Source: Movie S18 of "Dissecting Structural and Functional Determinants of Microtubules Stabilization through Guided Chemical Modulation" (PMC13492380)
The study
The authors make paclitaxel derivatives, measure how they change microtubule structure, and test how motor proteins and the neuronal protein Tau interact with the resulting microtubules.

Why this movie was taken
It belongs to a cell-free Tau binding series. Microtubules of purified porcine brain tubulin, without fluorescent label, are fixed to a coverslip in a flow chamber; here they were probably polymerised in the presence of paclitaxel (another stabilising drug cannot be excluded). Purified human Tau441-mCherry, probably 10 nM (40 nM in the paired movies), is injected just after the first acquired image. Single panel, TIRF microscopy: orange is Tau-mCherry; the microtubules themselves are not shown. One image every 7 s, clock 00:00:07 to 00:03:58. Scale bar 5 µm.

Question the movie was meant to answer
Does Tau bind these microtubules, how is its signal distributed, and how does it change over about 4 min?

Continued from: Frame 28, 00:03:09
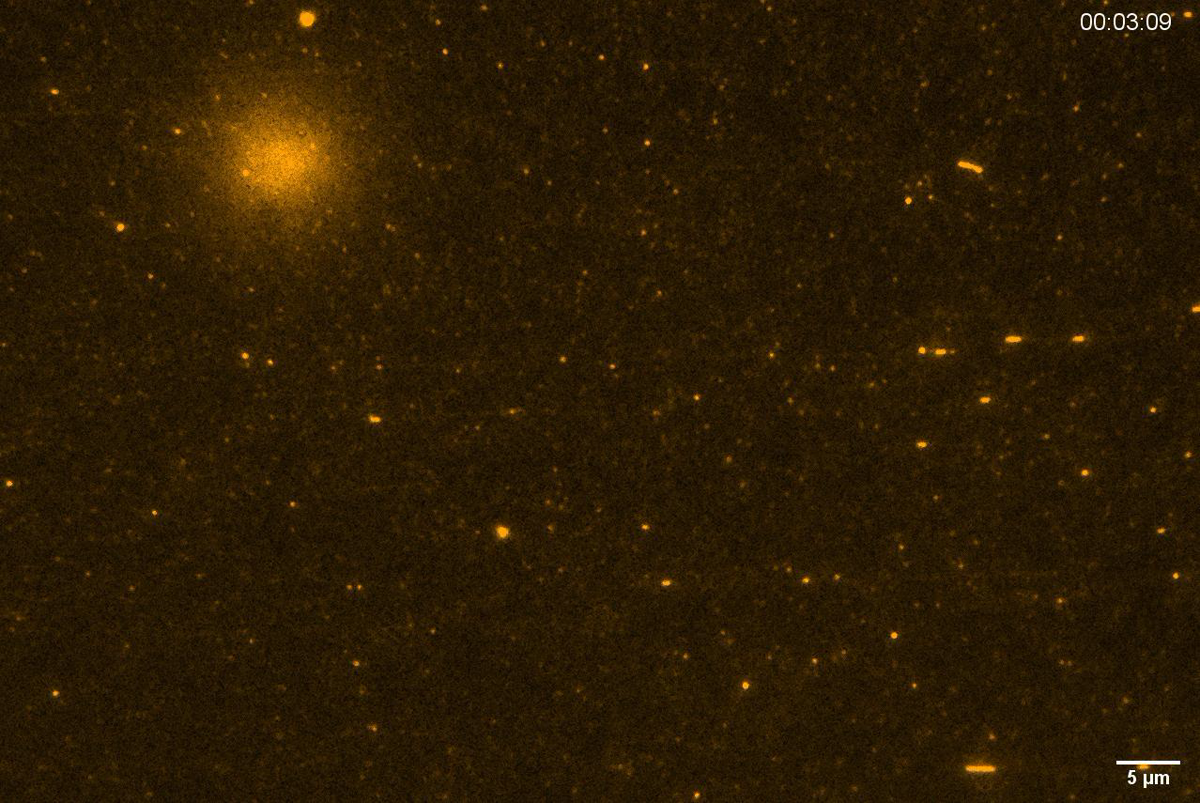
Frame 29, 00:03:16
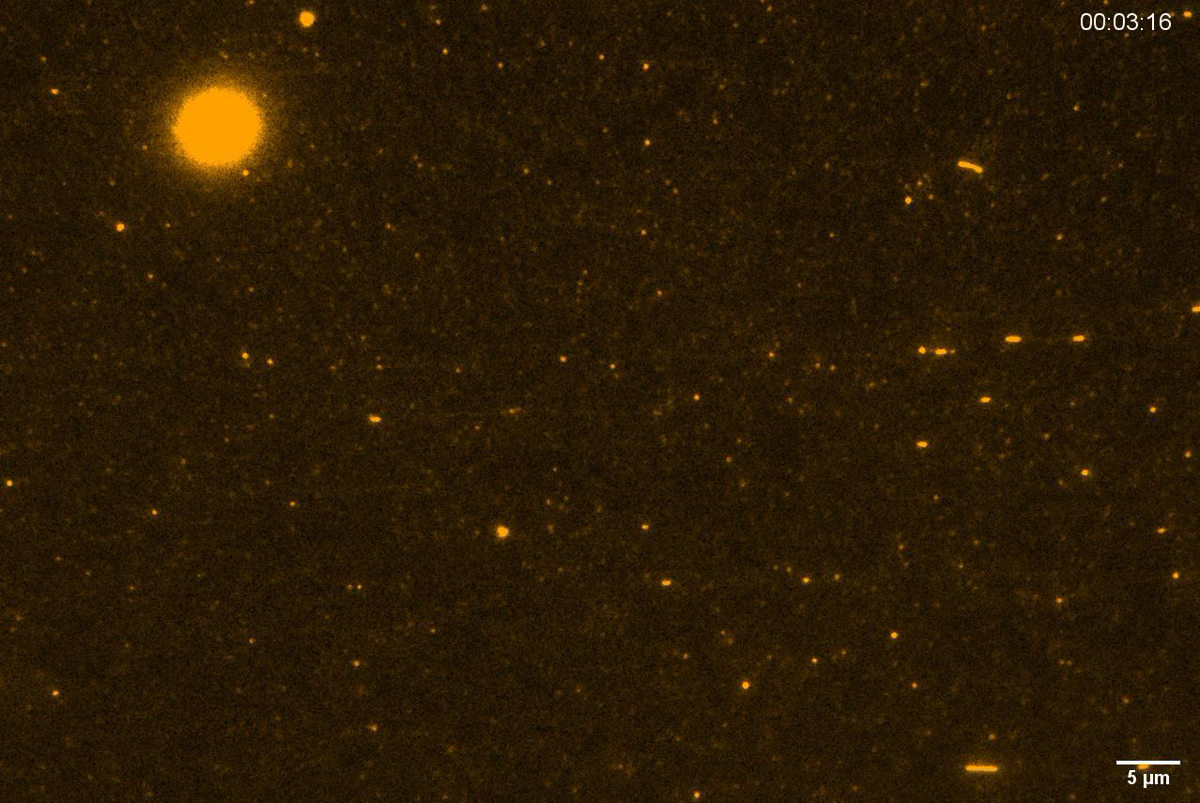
Tau-mCherry keeps extending the rod near the lower edge, which has gained about 0.2 µm in 7 s and reached 2.6 µm. The small envelope below the patch beyond the row is also longer than when it first became visible, now about 0.9 µm. The patch beyond the row and its younger in-line neighbour keep their positions and lengths, and the fused rod shows no clear change. The left-half patch also stays a short, elongated body, with only a near-noise trace of Tau on the lattice beside it. For these static patches, a minute or so without resolvable spreading suggests that Tau gain and loss at their edges are close to balanced. The continuing growth elsewhere argues against bleaching or exhausted Tau as the general explanation.

The drifting particle has moved about 6 µm and become much brighter and more compact, probably coming back toward the surface. Its round, saturated glow is not microtubule binding and hides whatever lies beneath it. The area it left shows no dense, filament-shaped Tau, and a bright punctum at its edge has not moved, as expected for Tau already fixed to the surface.

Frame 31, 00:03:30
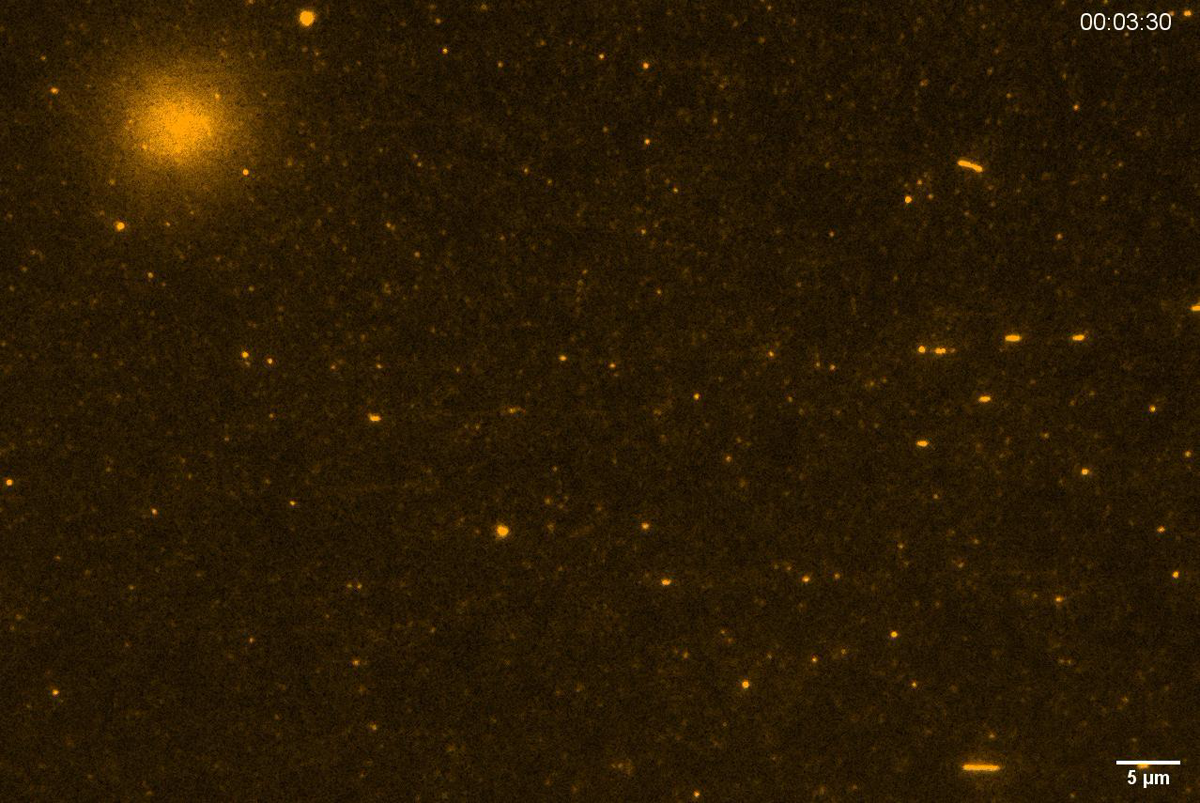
Tau-mCherry is still spreading along the rod near the lower edge, which has lengthened from about 2.6 to 2.9 µm in 14 s, with both ends advancing along its axis. The middle stays bright as the tips extend, which fits a cooperative envelope gaining Tau at its edges, at roughly three tubulin-dimer lengths per second, somewhat faster than its average so far. The small envelope below the patch beyond the row is also lengthening, to about 1 µm.

The patch beyond the row, its younger in-line neighbour and the left-half patch still hold their lengths. Because all patches share the same Tau solution, depletion alone poorly explains their pause; local lattice state, defects or obstacles probably matter more.

The drifting particle stayed bright, then moved about 4–5 µm and dimmed, leaving no filament-shaped Tau behind.

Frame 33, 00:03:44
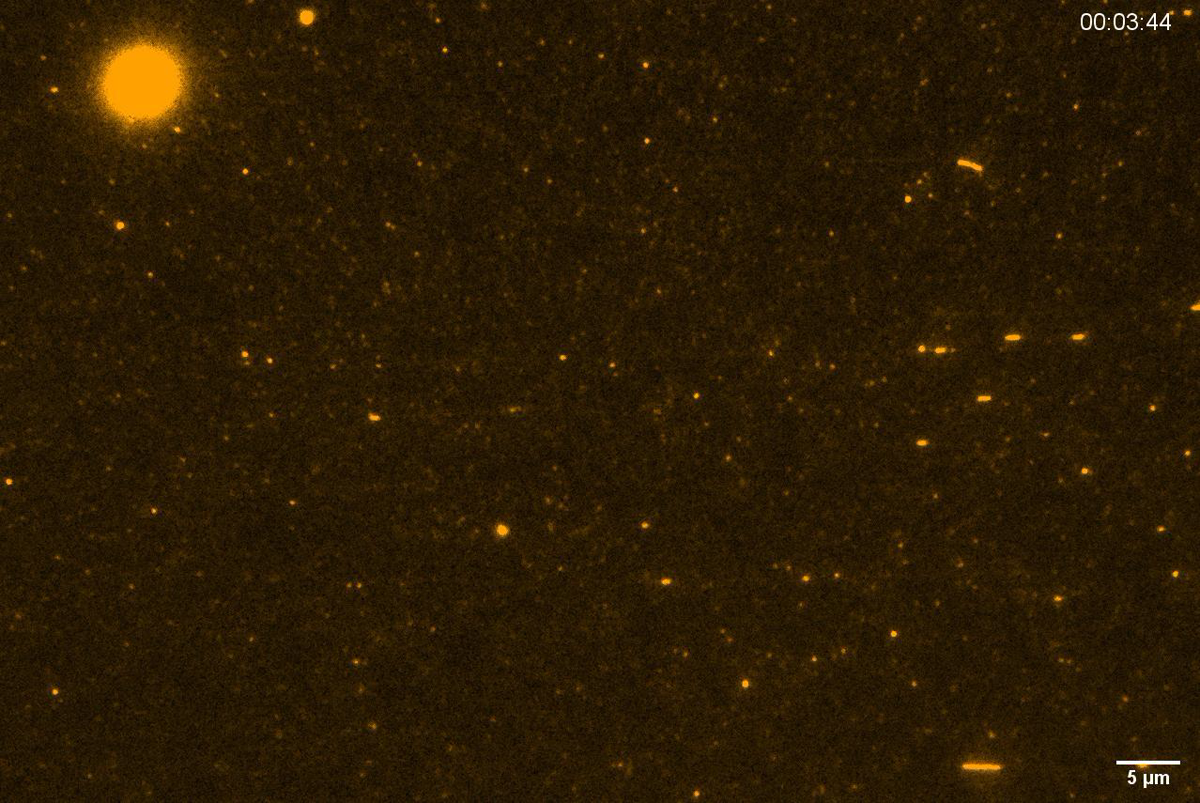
Tau-mCherry still occupies dense patches, and the rod near the lower edge may be lengthening more slowly. It has gone from about 2.9 to perhaps 3.1 µm with its middle still bright. That is about half the gain of the preceding 14 s and close to the resolution limit, so continued tip growth is likely but unproven.

The small envelope below the patch beyond the row is now clearly a short rod, about 1.1 µm, parallel to the neighbouring filaments, and its gain over these 14 s is similar to the long rod's. Tau there is almost certainly on a microtubule. The fused rod looks continuous and slightly bent, as expected if Tau follows one gently curved microtubule, and has lengthened little if at all. The other patches hold, with sparse Tau between them.

The drifting particle dimmed, then became saturated about 4–5 µm from where it was, still unattached. A small punctum now visible where its glare had been was already there before the particle passed over, so it was hidden rather than newly deposited.

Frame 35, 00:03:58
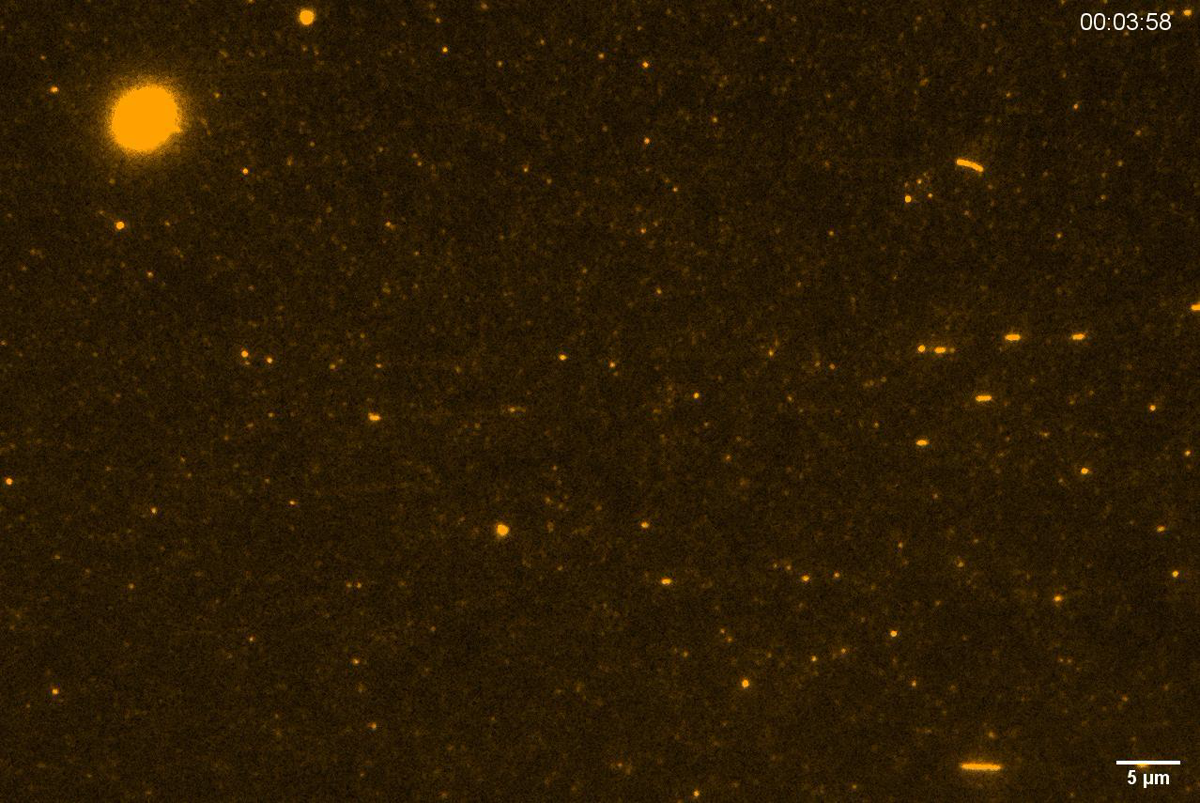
Tau-mCherry ends the movie held in a few dense patches, with only slow spreading in these last 14 s. The rod near the lower edge measures perhaps 3.2 µm against about 3.1 before, and any gain seems to be at one tip. That is within measurement error, but it fits slowing growth. The small envelope below the patch beyond the row has gained a similar 0.1–0.15 µm, and the fused rod may also be slightly longer. The patch beyond the row, its in-line neighbour and the left-half patch keep their places and lengths, with sparse Tau between them.

Over four minutes, Tau has bound these microtubules unevenly: a thin coat on most of the visible lattice that never built up, and a few patches that grew, fused or stalled. Cooperative binding beside Tau already bound probably explains this, with local lattice state setting where patches start and stop. Unlabelled tubulin leaves the undecorated length unknown, and no washout tests how firmly Tau is held.

The drifting particle moved about 3 µm, while a small punctum at its edge stayed fixed.

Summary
Purified Tau-mCherry distributes itself between a thin, weak coat along microtubules and a few dense patches, probably cooperative envelopes in which bound Tau favours more binding alongside. At 0:07 Tau was just arriving and the field was almost dark. By 0:14 puncta and faint lines had appeared, but the thin coat did not build up further and was, if anything, slightly weaker later. Dense seeds brightened within the next 7 s. Between 0:21 and 0:56 some puncta lengthened along the filaments, and by 1:31 two neighbouring patches had fused. New sites kept appearing, at 1:45, 1:52, 2:27 and about 2:34 and 2:48; the 2:27 site was visibly elongated by 3:02 and a short rod by 3:44.

The patches then diverged. The one beyond the row stalled near 1.3 µm from 1:24 and its in-line neighbour near 1 µm from 2:13, while the fused rod gained only about 0.3 µm, mostly in the last minute. The rod near the lower edge, which began at about 0:35, grew at both ends from about 1.1 µm (1:45) to 1.7 (2:27), 2.3 (3:02) and 3.2 (3:58), roughly two tubulin-dimer lengths per second on average; late slowing is not established. Many round puncta are probably glass-bound Tau.

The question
The movie answers this partly. Tau does bind: elongated, parallel patches are hard to explain as Tau on glass, and the faint lines recur as the same filaments in a companion movie of this field, probably at 40 nM Tau. Its signal is uneven, with sparse, near-noise lines and isolated dense patches (1:45 to 3:58). Over about 4 min the patches become more numerous and some lengthen, most clearly the lower-edge rod, while others stall; the sparse coat shows no sustained rise.

Without a tubulin channel, the movie cannot give the fraction of lattice covered or show that dark regions contain microtubules. One field, saturated patches and no controlled washout leave affinity and exchange unresolved, and this movie alone cannot isolate the drug's effect; the stabiliser and Tau concentration are themselves only probable.

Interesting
1. Patches sharing one solution grow differently: the lower-edge rod lengthens while the patch beyond the row stalls (1:45 to 3:58). Lattice state, defects or microtubule ends could set the limits. The difference is clear, the cause a guess. Label tubulin and track patch edges on paclitaxel and other drug-stabilised lattices; GMPCPP lattices, on which Tau forms no envelopes in other work [PMC13619133], would be the negative control.

2. The patch beyond the row and its in-line neighbour remain separated by about 4 µm from 2:27 to 3:58. In the companion movie, a faint Tau line joins them and the gap is still about 4 µm after 4 min, although the neighbour extends on its far side. A shared microtubule is therefore likely, and both facing edges seem blocked; why is open. Tubulin imaging would show whether a break, defect or crossing lies at those edges.

3. New patches keep arising minutes after injection (1:45, 1:52, 2:27, 2:34, 2:48), suggesting that nucleation is rare and random, or that landing Tau clusters seed them. Several brightened over two or more frames, which favours gradual gathering but does not settle it. Compare clarified with unclarified Tau, use single-molecule spiking, and repeat on the same microtubules after washout to see whether sites recur.

